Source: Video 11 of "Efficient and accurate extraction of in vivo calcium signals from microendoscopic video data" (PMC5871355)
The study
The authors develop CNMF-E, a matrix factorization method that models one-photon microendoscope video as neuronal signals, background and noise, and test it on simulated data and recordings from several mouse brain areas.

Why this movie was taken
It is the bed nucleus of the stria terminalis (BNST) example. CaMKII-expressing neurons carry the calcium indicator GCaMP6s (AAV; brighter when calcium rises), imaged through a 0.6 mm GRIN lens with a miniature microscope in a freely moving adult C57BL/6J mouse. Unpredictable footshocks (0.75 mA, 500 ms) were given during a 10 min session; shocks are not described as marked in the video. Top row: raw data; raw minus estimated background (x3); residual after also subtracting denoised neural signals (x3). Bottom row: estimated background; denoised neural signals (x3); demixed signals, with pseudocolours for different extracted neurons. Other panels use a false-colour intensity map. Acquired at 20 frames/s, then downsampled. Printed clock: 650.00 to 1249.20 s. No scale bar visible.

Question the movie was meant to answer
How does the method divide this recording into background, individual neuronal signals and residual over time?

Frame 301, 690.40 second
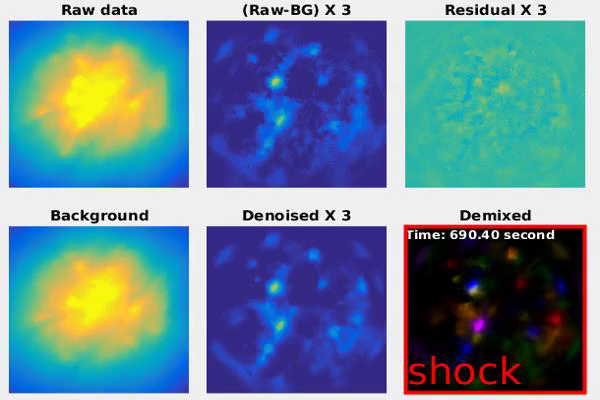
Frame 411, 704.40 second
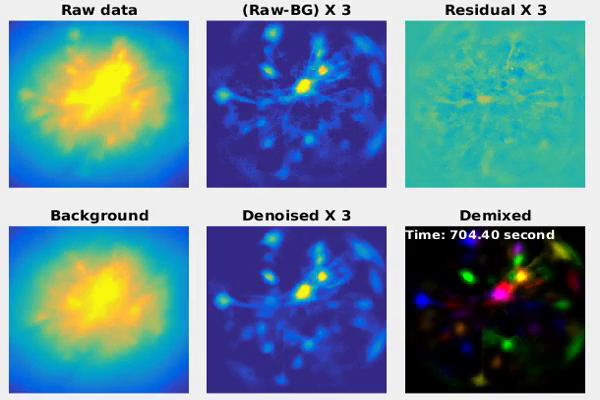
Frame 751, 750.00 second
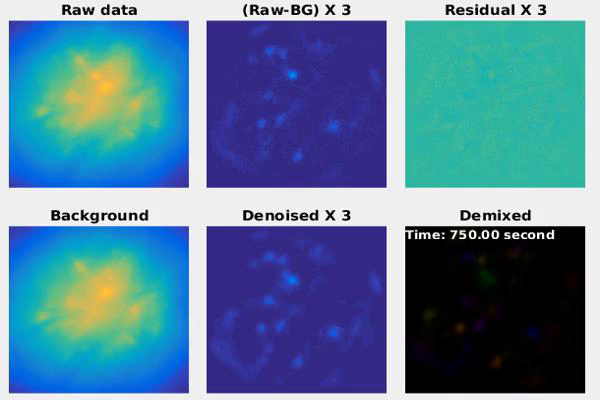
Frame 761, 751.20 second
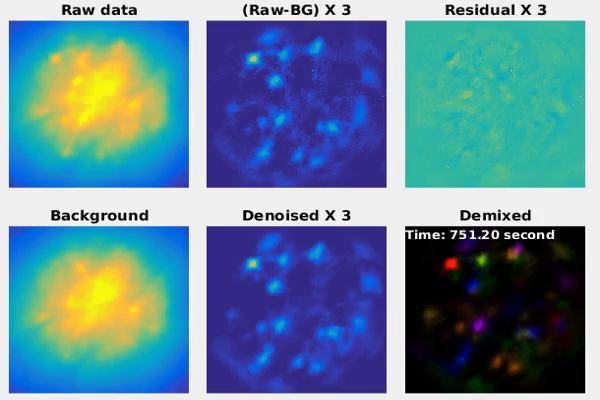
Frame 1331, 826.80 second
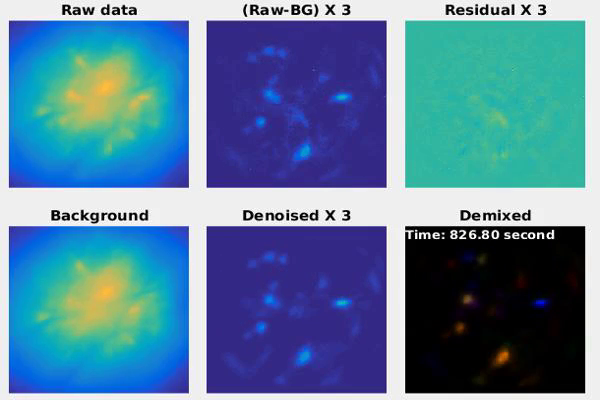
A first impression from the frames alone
A neuron becomes almost tonically active after the first marked shock, then wanes over minutes. This soma is not evident in the sampled frames at 650, 667 or 684 s. It is lit at 701, 718 and 735 s and in most sampled frames until about 1028 s, whether the rest of the field is quiet or bursting. It is faint by 1044 to 1062 s and nearly absent in quiet frames at 1079, 1181 and 1249 s. It dims almost completely near 865 s, which favours repeated firing over a fixed raised baseline. A single shock or the onset of threat may switch some BNST neurons into a minutes-long persistent state, which would suit this region's known role in sustained threat. This is one cell and one onset, so coincidence, focus drift or baseline estimation could explain it.

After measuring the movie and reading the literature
Repeated bursts keep one shocked-mouse neuron lit
In one mouse, one neuron that was dim for the 40 seconds shown before the first footshock stayed lit for most of the next three minutes, apparently because bursts at shocks and field-wide events came before its calcium signal had faded; whether the shock caused this was not testable, and the paper already plots a smaller version in the neighbouring cell.

No cause can be assigned: this is one cell, in one mouse, with one first shock, 40 s of baseline and no unshocked BNST movie.

The time course itself is real. Background-subtracted signal has a median of 0.023 before the first marked shock, 0.15-0.18 from 691 to 837 s, and 0.008-0.015 in quiet late blocks. Ring-subtracted raw pixels agree, the fitted background changes little and the residual is flat, so the model's baseline did not invent it. The image did not drift or lose focus. The cell has the largest early excess of 48 sources. Five of 48 meet a looser version of the profile, but only this cell and (91,134) stay raised between events.

The glow is built from separate rises that fade over roughly 4-12 s. Nine of 11 shocks have a rise. With the cell's surroundings excluded from the field signal, 19 of 25 rises lie near a field-wide event (9.8 expected), and after removing shocks 9 of 16 do (4.2 expected, p=0.007; weakest threshold pair p=0.061). The clearest example is at 870.5 s: the cell was almost dark, and relit with a field-wide event and no shock. I therefore favour overlapping transients over one latched state.

Several results limit that reading. Seven of 16 non-shock rises had no field-wide event. The fall from 15 rises in 250 s to 10 in the last 310 s is only suggestive. No rise was detected before the first shock, but there was almost no chance to see one. The apparent fading of shock responses vanishes once the preceding level is subtracted (rho 0.08), so what wanes is the raised level, not the shock response. A single slow decay from the first shock fits the trace better (R2 0.35) than any field-wide model (0.27), so a slow state added to the transients is not excluded. Source (63,30) is as slow and was active before the shock, and whole-field brightness also declined. None of 74 sources in the PFC and hippocampal movies was as slow, a weak control.

The paper does not discuss this, yet Figure 9 nearly shows it: example neuron 7 sits on the weaker neighbour and its trace is raised, renewed and waning in the same way; neuron 9 steps up at the first shock. The nearest other study opened, PMC12680374, aligns BNST activity to tones and 10 s after shocks. What remains new is one unplotted cell's measured course.

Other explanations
1. The first shock starts a slowly decaying state in this cell (about 18%). For: largest step at 691 s; first-shock-only 160 s decay gives R2 0.35, best of the models tried (all-shock kernels at most 0.05; field-wide at most 0.27); the raised level, not the shock response, is what wanes. Against: near zero at 862-871 s, restarted without shock, made of discrete rises. A mixture with the best reading is possible.
2. Coincidence or ordinary slow fluctuation (about 13%). For: one onset, 40 s of baseline, cell chosen by eye; source (63,30) has the same 21.3 s autocorrelation time and a longer run (186 s) while already active before the shock. Circular shift of this cell's trace: 0.7-0.9% of shifts as large, uncorrected for picking it among 48 sources.
3. Background, neuropil or baseline leakage (about 6%). For: slow correlation with whole-field raw brightness 0.78. Against: local in ring-subtracted raw pixels, small change in fitted background, residual flat at 0.495-0.503; median source index 0.008 against 0.48.
4. Focus drift, bleaching or display change (about 2%). Against: no drift or sharpness change; late responses persist.
5. Merging with the neighbour (about 1%). Against: stable green/red colour ratio 0.48-0.56 when bright and a different trace, though red-channel correlation is 0.72.

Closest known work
Nearest: PMC5871355 (source, opened): same recording, shock responses reported, neighbour's similar trace plotted in Figure 9C. Left as new: only the measured time course of this unplotted cell and its link to non-shock field-wide events.
PMC12680374 (passages opened): GCaMP6s photometry in BNST and event frequency of BNST CRF neurons in full and partial fear conditioning; aligned to tones and to 10 s after shock or omission. Same region and stimulus; no minutes-long single-cell trace in the passages read.
PMC8203647 (passages opened): miniscope imaging of BNST CRF neurons, synchronized recruitment by noxious heat; different stimulus.
PMC8713515 (passages opened): dorsal BNST output neurons imaged during shock- and reward-paired cues.
PMC7899651 (passages opened): BNST-prefrontal circuit in partially reinforced fear; cites Daldrup 2016 on neuronal correlates of sustained fear in anterolateral BNST, probably closer by title, not found by my searches and not read.
PMC10875141 (search opening only): sustained CA1 bulk calcium increase after footshock.

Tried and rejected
Adaptation of the shock response: withdrawn; baseline-corrected responses are 0.146, -0.021, 0.052, -0.065, -0.017, 0.067, 0.069, 0.078, 0.040, 0.017, 0.059. Field-wide link was first tested with the cell included (21 of 25); excluding it gives 19 of 25 at the same event threshold, and the weakest non-shock result is p=0.061. Neighbour's rises: 18 of 25 near field-wide events (p=0.008), 8 of 11 shocks; but its early-minus-pre-shock contrast is not unusual under shifting (p=0.16). Shock-only exponential: R2 at most 0.05; first shock only, 160 s: 0.35; field-wide, 3-6 s: 0.27; none adequate. Drift: none. Background or residual absorption: too small. Uniqueness: (63,30) is as slow but active before the shock. One script failed on memory and one on a library argument; both were rerun.

